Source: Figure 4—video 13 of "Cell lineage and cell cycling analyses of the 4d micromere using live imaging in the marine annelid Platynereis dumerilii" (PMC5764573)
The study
The authors film living embryos and larvae of a marine annelid by confocal microscopy and manually trace the descendants of one early cell, the 4d micromere, whose two daughters are the left (ML) and right (MR) mesoblasts.

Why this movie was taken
It follows one sub-lineage, 8ml, a daughter from the eighth division of the left mesoblast line. A wild-type embryo (Sample A) was injected in the D quadrant at the four-cell stage with mRNAs for HistoneH2A-mCherry (nuclei), mVenus-Cdt1(aa1-147) (cell cycle reporter) and EGFP-caax (membranes); the rest is unlabelled. Fluorescence is shown in grey. Spots placed by hand mark nuclei: blue/cyan, ML lineage; yellow, 8ml and its descendants; orange, some MR cells (only partly traced); pink/magenta, putative primordial germ cells. Single 3D view in Imaris, lateral, posterior to the right, dorsal up. Only part of the embryo's depth was imaged. Stacks every 10 min for about 12 h from 8 h after fertilization, at an estimated 26–28°C; clock shows elapsed time. Scale bar 20 µm.

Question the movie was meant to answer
Where do the descendants of 8ml lie over time, relative to the other traced cells?

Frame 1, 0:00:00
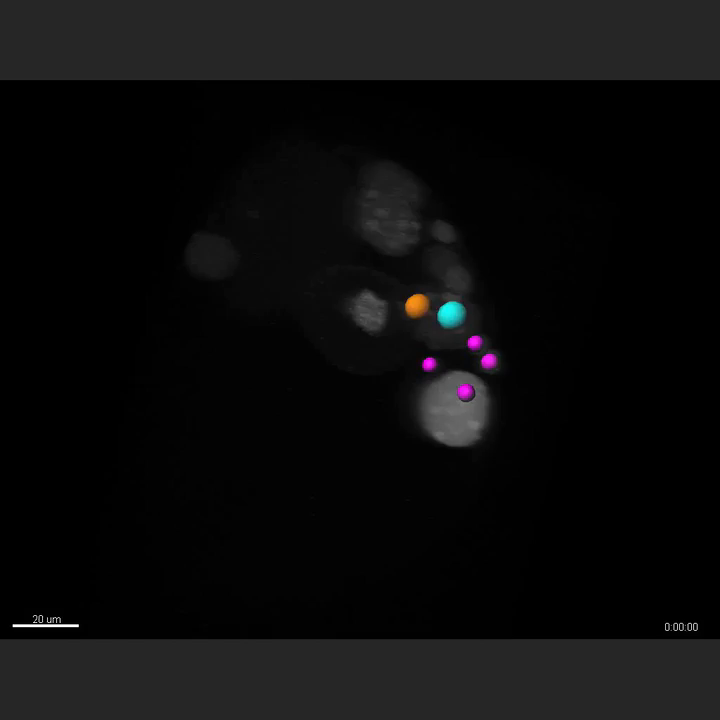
The film follows the D quadrant of a spiralian embryo, where 4d has already divided into left and right mesoblasts, ML and MR. In other *Platynereis* work, each mesoblast first buds two small cells, the putative primordial germ cells (PMC3348064). It is then thought to divide repeatedly and unequally like a stem cell, building a mesodermal band on its side. Birth order may therefore help set where a daughter's descendants end up. The tracing tests this for 8ml, asking where its progeny lie relative to the rest of the ML line.

Now, about 8 h after fertilization, the embryo is at the start of that programme. One ML and one MR nucleus sit close together at the posterior, with four putative germ cells clustered just ventral and posterior to them, which fits two from each side. The 8ml cell has not been born, since no nucleus carries its mark.

Only D-quadrant descendants inherited the mRNAs, so the dark remainder is unlabelled embryo, not empty space. The large, bright ventral nucleus could belong to the yolky 4D macromere or to a big ectodermal precursor, while the dorsal nuclei are likely ectodermal 2d descendants. Because the reporters are merged, brightness alone cannot give cell-cycle phase.

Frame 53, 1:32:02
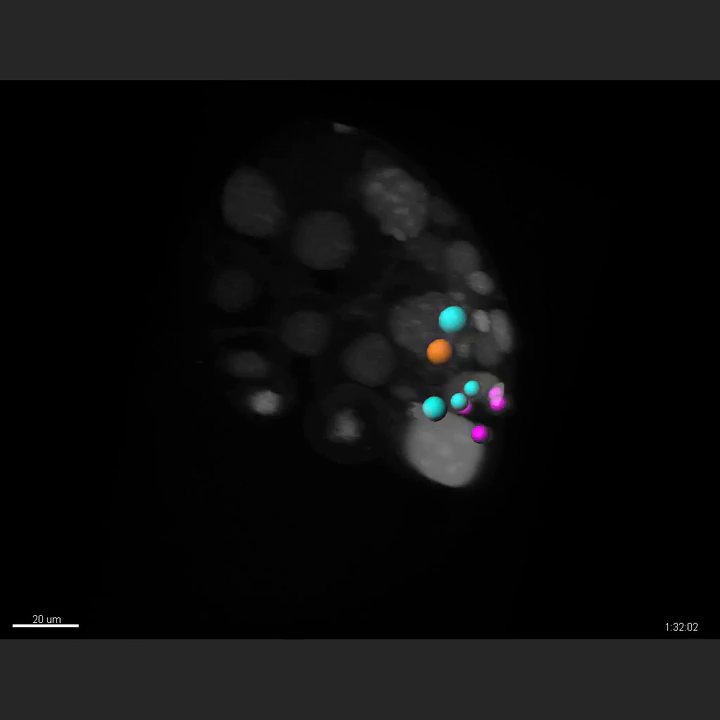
The left mesoblast is now working as a stem cell. It stays beside MR while its line gains three traced cells in turn, by 0:13, 0:41 and 1:10. That is roughly one every half hour, as expected if ML divides repeatedly and leaves each daughter behind. They should be 3ml, 4ml and 5ml, if the first two divisions made the germ cells. The first two are small and lie near the germ cells; 5ml is marked as larger and lies most anterior, so unequal division may already be giving successive daughters different sizes. All three lie ventral to ML, between it and the large ventral nucleus, where the left band is starting.

The putative germ cells remain four at the posterior, with no visible division. This fits other work, in which germ cells no longer take up EdU once they have formed (PMC3348064). The large ventral nucleus also stays single, while neighbouring cells condense chromosomes and nuclei multiply dorsally. MR's lack of marked daughters reflects partial tracing. No cell carries the 8ml mark yet.

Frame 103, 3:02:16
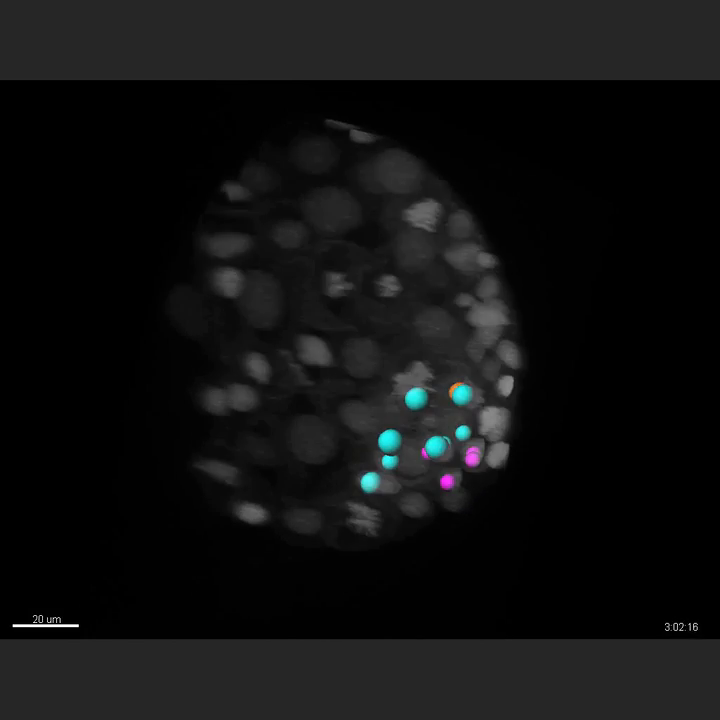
The left mesoblast keeps budding while its earlier daughters begin to expand the band: traced ML-line nuclei rise from four to eight, still with no 8ml mark. New nuclei appear beside ML by 1:50 and 2:22, 30 to 40 minutes apart; they are 6ml and 7ml. Two more arise away from ML. By 2:40 6ml has split, about 50 minutes after its birth, into two similar-sized cells, and the ventral one moves to the anteroventral front. By 3:02 a small cell lies between these two; it comes from 5ml, which divides unequally nearly two hours after its birth. The small 3ml and 4ml have not divided, so later-born daughters cycle sooner. ML stays posterior beside MR, and the band lengthens anteroventrally. A second MR-line mark by 2:33 fits parallel division on the right.

The four germ cells still show no division while neighbouring nuclei condense chromosomes and multiply, supporting cell-cycle arrest. The big ventral nucleus dissolves into diffuse signal by 2:01, and smaller nuclei occupy its place, so it probably divided. That makes an ectodermal precursor more likely than the 4D macromere, though an unequal 4D division is possible. Labelled nuclei now extend farther ventrally, probably through proliferation and ectodermal spreading, though embryo rotation may contribute.

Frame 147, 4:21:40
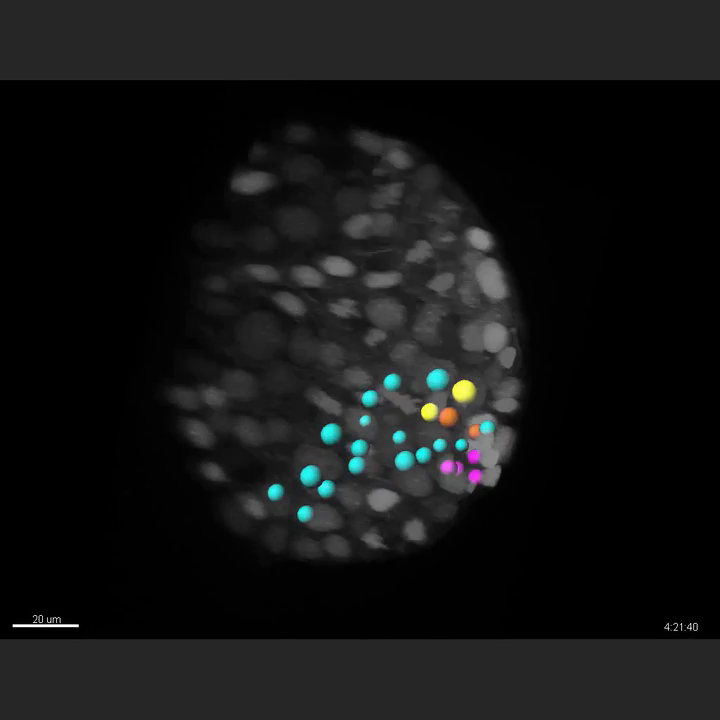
The left mesoblast produces 8ml by 3:13, about 50 minutes after 7ml, then pauses while its daughters take over expanding the band. ML, still beside MR at the posterior edge, gains no new neighbour for over an hour, breaking its rhythm. Its smaller mark fits a mesoblast reduced by unequal divisions.

8ml lies dorsal and anterior to ML, near the band's posterodorsal end. First divisions pass backward at a steady interval: 7ml has split by 3:13 and 8ml by 4:00, each about 50 minutes after its birth, as 6ml did. The later daughters therefore seem to run a similar clock. The small 3ml and 4ml wait more than three hours, first dividing by 4:21. 8ml's division looks unequal, leaving a larger posterodorsal cell and a smaller anteroventral one.

Traced ML-line nuclei rise from eight to nineteen, including both 8ml daughters, and the band lengthens through division and probably cell movement. Birth order does not yet map simply onto position: 6ml progeny lead anteroventrally, ahead of 5ml's, while the older 3ml and 4ml lie posterior beside the germ cells. The four germ cells again show no division.

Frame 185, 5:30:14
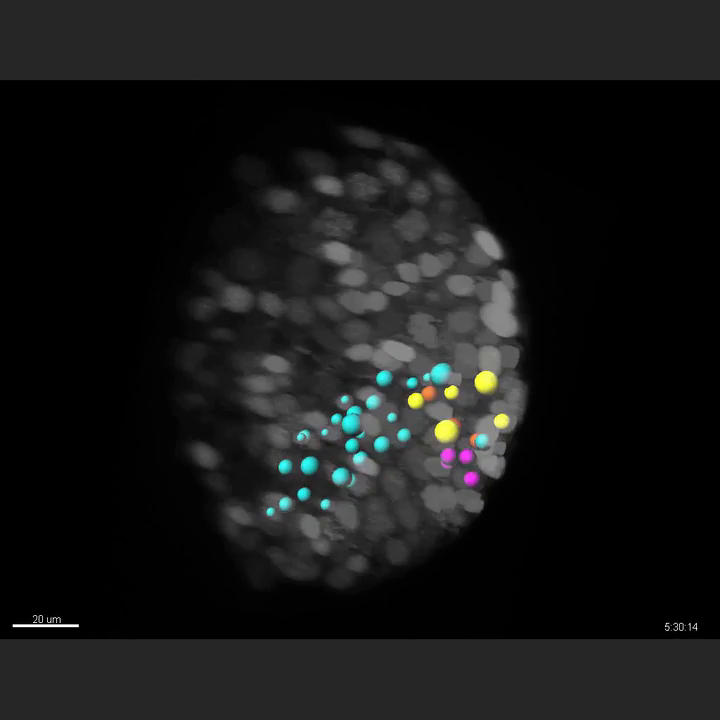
The 8ml lineage now builds the posterior end of the left mesodermal band, and its unequal daughters cycle at different rates. The larger daughter divides by 4:43 into two similar-sized cells, one staying posterodorsal and the other settling ventrally near the germ cells. The smaller daughter divides only by 5:23, over 80 minutes after its birth, so inherited size or determinants may influence cycle length. A small fifth 8ml-line cell also appears by 5:23 at the posterior edge, probably budded unequally from the large posterodorsal cell beside it.

Older ML progeny multiply anteroventrally, bringing the traced ML line from nineteen to about thirty-five nuclei. The small 3ml and 4ml cells beside the germ cells shift forward by about 14 µm while 8ml's ventral descendant occupies the space behind. The germ cells hardly move, so this suggests cell rearrangement as well as division, carrying the oldest cells past the younger clone and leaving late-born progeny posterior.

ML remains single beside MR, extending its pause. The four germ cells still do not divide.

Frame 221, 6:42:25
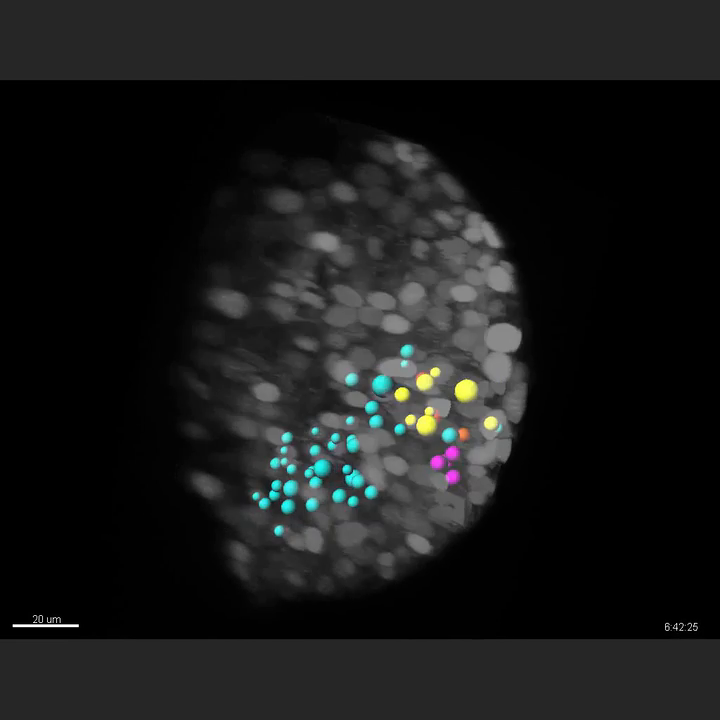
The two large 8ml descendants now behave like small stem cells, each keeping its size and posterior position while budding small daughters. The ventral one gains a small neighbour in front by 5:41 and another behind it by 6:31, and the posterodorsal one gains one in front by 6:13, taking the 8ml line from five cells to eight. Buds this small, about 50 minutes apart ventrally, support unequal division. Whether these cells found a lasting growth zone is only a guess. In other work growth-zone cells take up EdU only from about 14 h (PMC3348064), so the long-quiet ML may be the better candidate, although stages match only roughly.

Older ML progeny keep multiplying anteroventrally, so the whole traced ML line rises from about thirty-five to forty-five nuclei. They gather into a compact cluster, now including the small oldest cells, joined by a sparse bridge of 7ml progeny to the 8ml cells, which stay posterior.

ML stays single until 6:31, but by 6:42 two ML-line cells flank its former place beside MR, so it has divided after a pause of about three and a half hours. The germ cells shift slightly but show no division, though one is partly hidden by the end.

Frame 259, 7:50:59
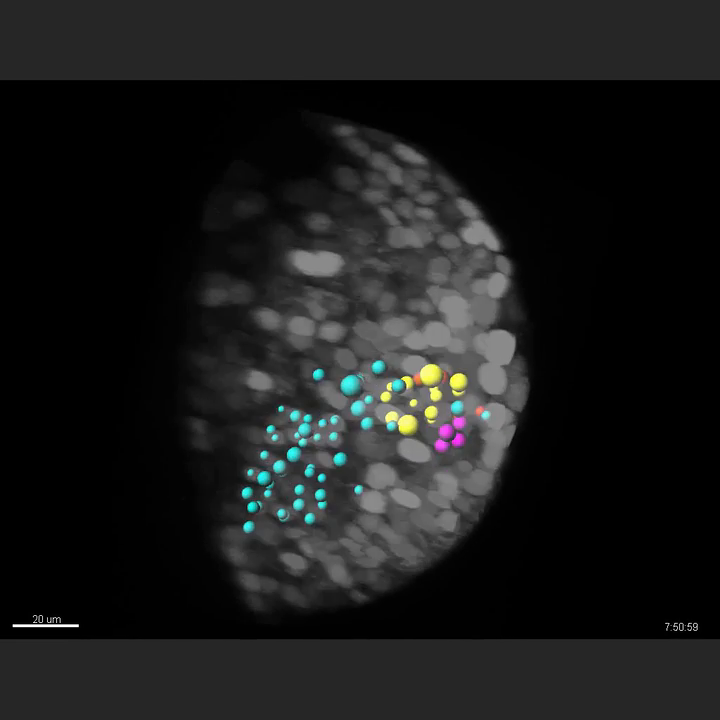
The 8ml line continues to build the posterior end of the left band, growing from eight to about fourteen cells, while the surrounding mesoderm compacts. Its large posterodorsal cell stays single until 7:22, then by 7:33 has a posterior neighbour nearly as large, so it probably divided about 80 minutes after its last bud and far less unequally. Small cells lie behind the large ventral cell from 6:53, and a medium-sized one joins them by 7:22. Budding is thus giving way to more even division.

Older ML progeny increase more modestly, by about nine cells, and rearrange. Their compact cluster stretches dorsally into an elongated sheet, with small cells nearest the bridge, as expected of a spreading band; early segmental grouping is only a guess.

All four germ cells are visible again, still undivided. They move about 9 µm dorsally, mainly after 7:11, while posterior ectodermal nuclei hardly move and those farther ventral drift slightly the other way. This is internal cell movement, not embryo rotation. The ML daughter beside them moves dorsally by a similar distance, so the germ cells may be carried with their mesoblast neighbours, although active migration is not excluded.

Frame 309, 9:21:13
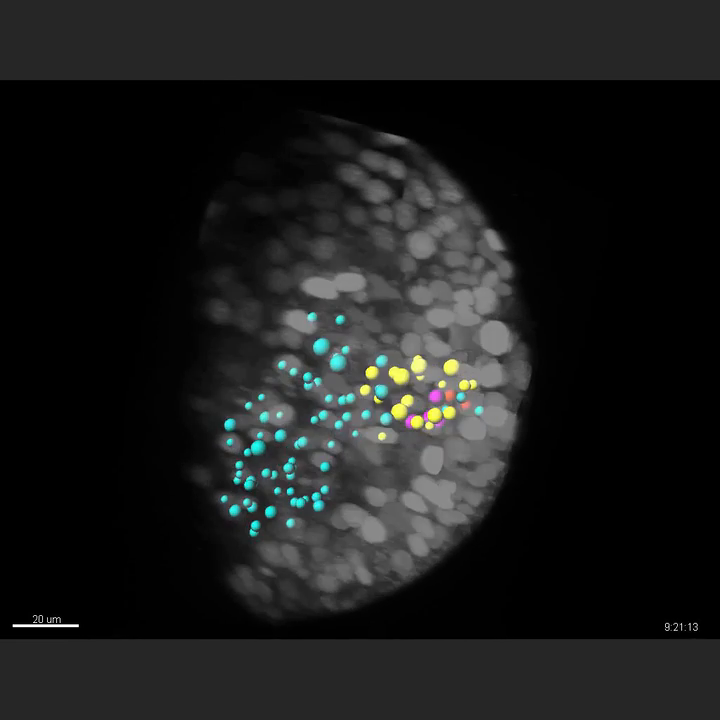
The 8ml line stays at the posterior end of the left band while its large cells give way to more evenly sized progeny, growing from about fourteen to nineteen cells. Its two large dorsal sisters stay side by side until 8:52; the posterior one is replaced by smaller cells by 9:03, and the anterior one by 9:21. The stem-cell-like budding within 8ml therefore seems to be temporary, which argues against these cells being lasting growth-zone stem cells. One small daughter lies anteroventrally by 9:21.

Older ML progeny fill the sparse bridge by about 8:34, mainly with 7ml cells, making the band continuous, and add some twenty cells. Their dorsal edge advances more than 15 µm, mostly after 8:19, whereas the large ectodermal nucleus above splits and its daughters lie slightly farther ventral. That favours mesoderm spreading beneath ectoderm over rotation.

The germ cells remain four, but move dorsally and anteriorly and come to overlap the 8ml cells in this lateral view. They are not mixed into the clone: seen from behind, this embryo's germ cells lie nearer the midline, beside ML's daughters, with 8ml cells to their left. Whether they migrate or are carried remains unclear.

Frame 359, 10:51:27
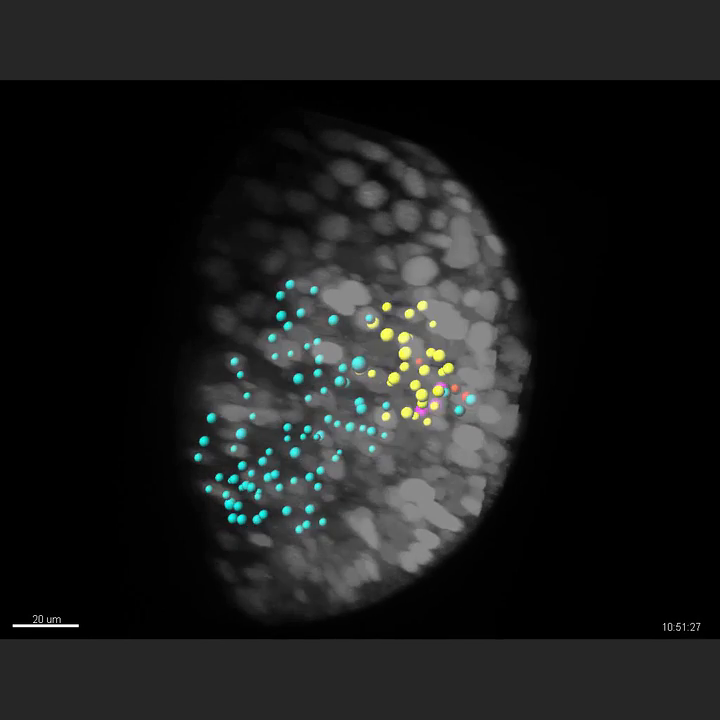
The left mesodermal band continues to broaden dorsally, and the 8ml clone reshapes into a tall posterior block. Its cells rise from about nineteen to roughly twenty-six, while the clone becomes longer dorsoventrally and slightly shorter along the body axis. Its dorsal edge advances about 15 µm, mostly after 9:35. Posterior ectodermal nuclei barely move, which again favours mesoderm spreading or rearranging beneath ectoderm over rotation.

The last two large dorsal 8ml cells seem to divide between 10:18 and 10:37, leaving cells of similar size. This supports the loss of stem-cell-like asymmetry within 8ml.

Older ML progeny keep dividing at a similar relative pace, adding some twenty cells, and also extend dorsally. The cells along the shared border are 7ml progeny, and only a few overlap 8ml cells, so the clone stays largely coherent and posterior, as its late birth predicts. ML's descendants remain at the posterior edge near MR-line cells.

The germ cells do not follow this dorsal spread. They stay level with the clone's posteroventral part, nearer the midline and partly hidden, with no visible division, so carriage with all of 8ml is unlikely.

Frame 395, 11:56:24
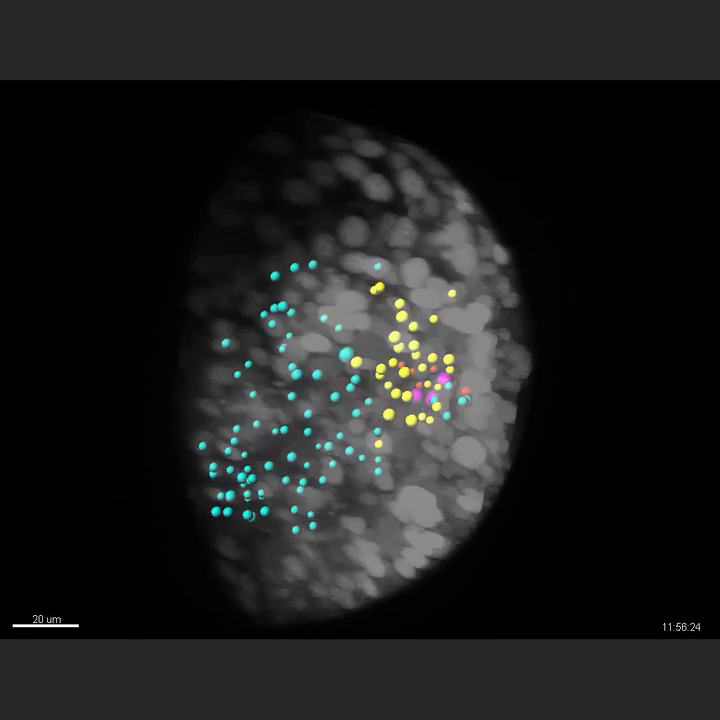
The left band keeps stretching dorsoventrally. The 8ml clone still divides at about its earlier pace, gaining five or six cells to reach about thirty-two, yet lengthens from roughly 35 to 47 µm as leading cells move about 6 µm dorsally and one cell slips about 8 µm ventrally. These displacements show that rearrangement contributes alongside division.

Older ML progeny show no clear increase, although hidden or dropped cells could contribute. Their dorsal edge also advances about 6 µm. One cell at the 8ml border travels dorsally by about 16 µm, overtaking its neighbours, which suggests individual migration. Dorsal ectodermal nuclei shift little or slightly ventrally, again arguing against rotation.

ML's descendants rise from three to about five, staying posterior near the germ cells. At least three germ cells remain visible here, and the view from behind still shows all four, undivided and nearer the midline than 8ml. The MR-line marks that overlap 8ml lie across the midline. Overall, four sub-lineages now form neighbouring territories in birth order, from 5ml anteroventrally through 6ml and 7ml to 8ml as a coherent posterior block, which supports birth order influencing position.

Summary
The left mesoblast works as a stem cell: it stays posterior and adds daughters whose own divisions build a mesodermal band. It yields 3ml to 8ml by 0:13, 0:41, 1:10, 1:50, 2:22 and 3:13, at intervals of about 30 to 50 minutes, then pauses until about 6:42. First divisions of 6ml, 7ml and 8ml pass backward (by 2:40, 3:13 and 4:00), each about 50 minutes after birth. 5ml waits nearly two hours and the small 3ml and 4ml more than three. 8ml divides unequally. Its larger daughter yields two large cells, which probably bud small cells until about 7 h, before more even divisions replace this pattern between about 7:30 and 10:37. The clone grows from two cells (4:00) to eight (6:42), about nineteen (9:21) and about thirty-two (11:56).

Older progeny, mainly 7ml's, fill the gap ahead of 8ml by 8:34. From about 8:20 the band spreads dorsally while nearby ectoderm moves little or slightly ventrally, so the mesoderm probably rearranges beneath it. Late in the movie, 8ml's clone lengthens through both cell displacement and division. The four putative germ cells show no division and finish near the midline, beside the posterior mesoderm.

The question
8ml's descendants stay in the posterior part of the left band, behind nearly all older ML progeny and ahead of ML's own few late descendants. At 4:00 they lie dorsal and anterior to ML. At 6:42 a sparse bridge of 7ml cells links them to the older anteroventral cluster. By 9:21 they adjoin that population. At 11:56 they form a tall, largely coherent block that meets 7ml progeny at its anterior border, and the 5ml, 6ml, 7ml and 8ml territories lie in birth order from anteroventral to posterior. That order is not there from the start: at 4:21 6ml leads, and the small 3ml and 4ml lie posterior until they move forward past 8ml. The germ cells and MR cells that overlap 8ml laterally are at other depths; seen from behind, the germ cells lie nearer the midline and the MR cells across it. The movie does not show final fates.

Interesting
1. The germ cells show no division for 12 h while neighbours multiply, which suggests cell-cycle arrest. Other work agrees: germ cells take up no EdU when it is given after about 8 h (PMC3348064). Separate Cdt1 signal would show the phase in which they stop. Their dorsal shift after 7:11 matches that of the ML daughter beside them, so they may be carried; ablating ML or 8ml would test this against migration.

2. 8ml's large descendants seem to switch from unequal budding to more even division, perhaps a change from stem-cell-like to proliferative behaviour. Confidence is moderate, because hand-placed marks are an imperfect guide to cell size. Measuring cell volumes from the membrane label and imaging spindles would test it.

3. The wait before a daughter's first division shortens with birth order, from over three hours (3ml, 4ml) to about 50 minutes (6ml to 8ml). The early daughters are marked as smaller, so size or inherited determinants could set the wait. Confidence in the timing is high, to within the 10-minute interval; the cause is a guess. Measuring birth volumes, or changing size by altering spindle position, would test it.

4. The clone's late dorsoventral lengthening, with one border cell travelling about 16 µm past its neighbours, suggests active rearrangement or migration. Confidence is moderate. Tracking mesoderm against overlying ectoderm in three dimensions, protrusion imaging, and blocking division or actomyosin would separate cell movement, proliferation and passive deformation.

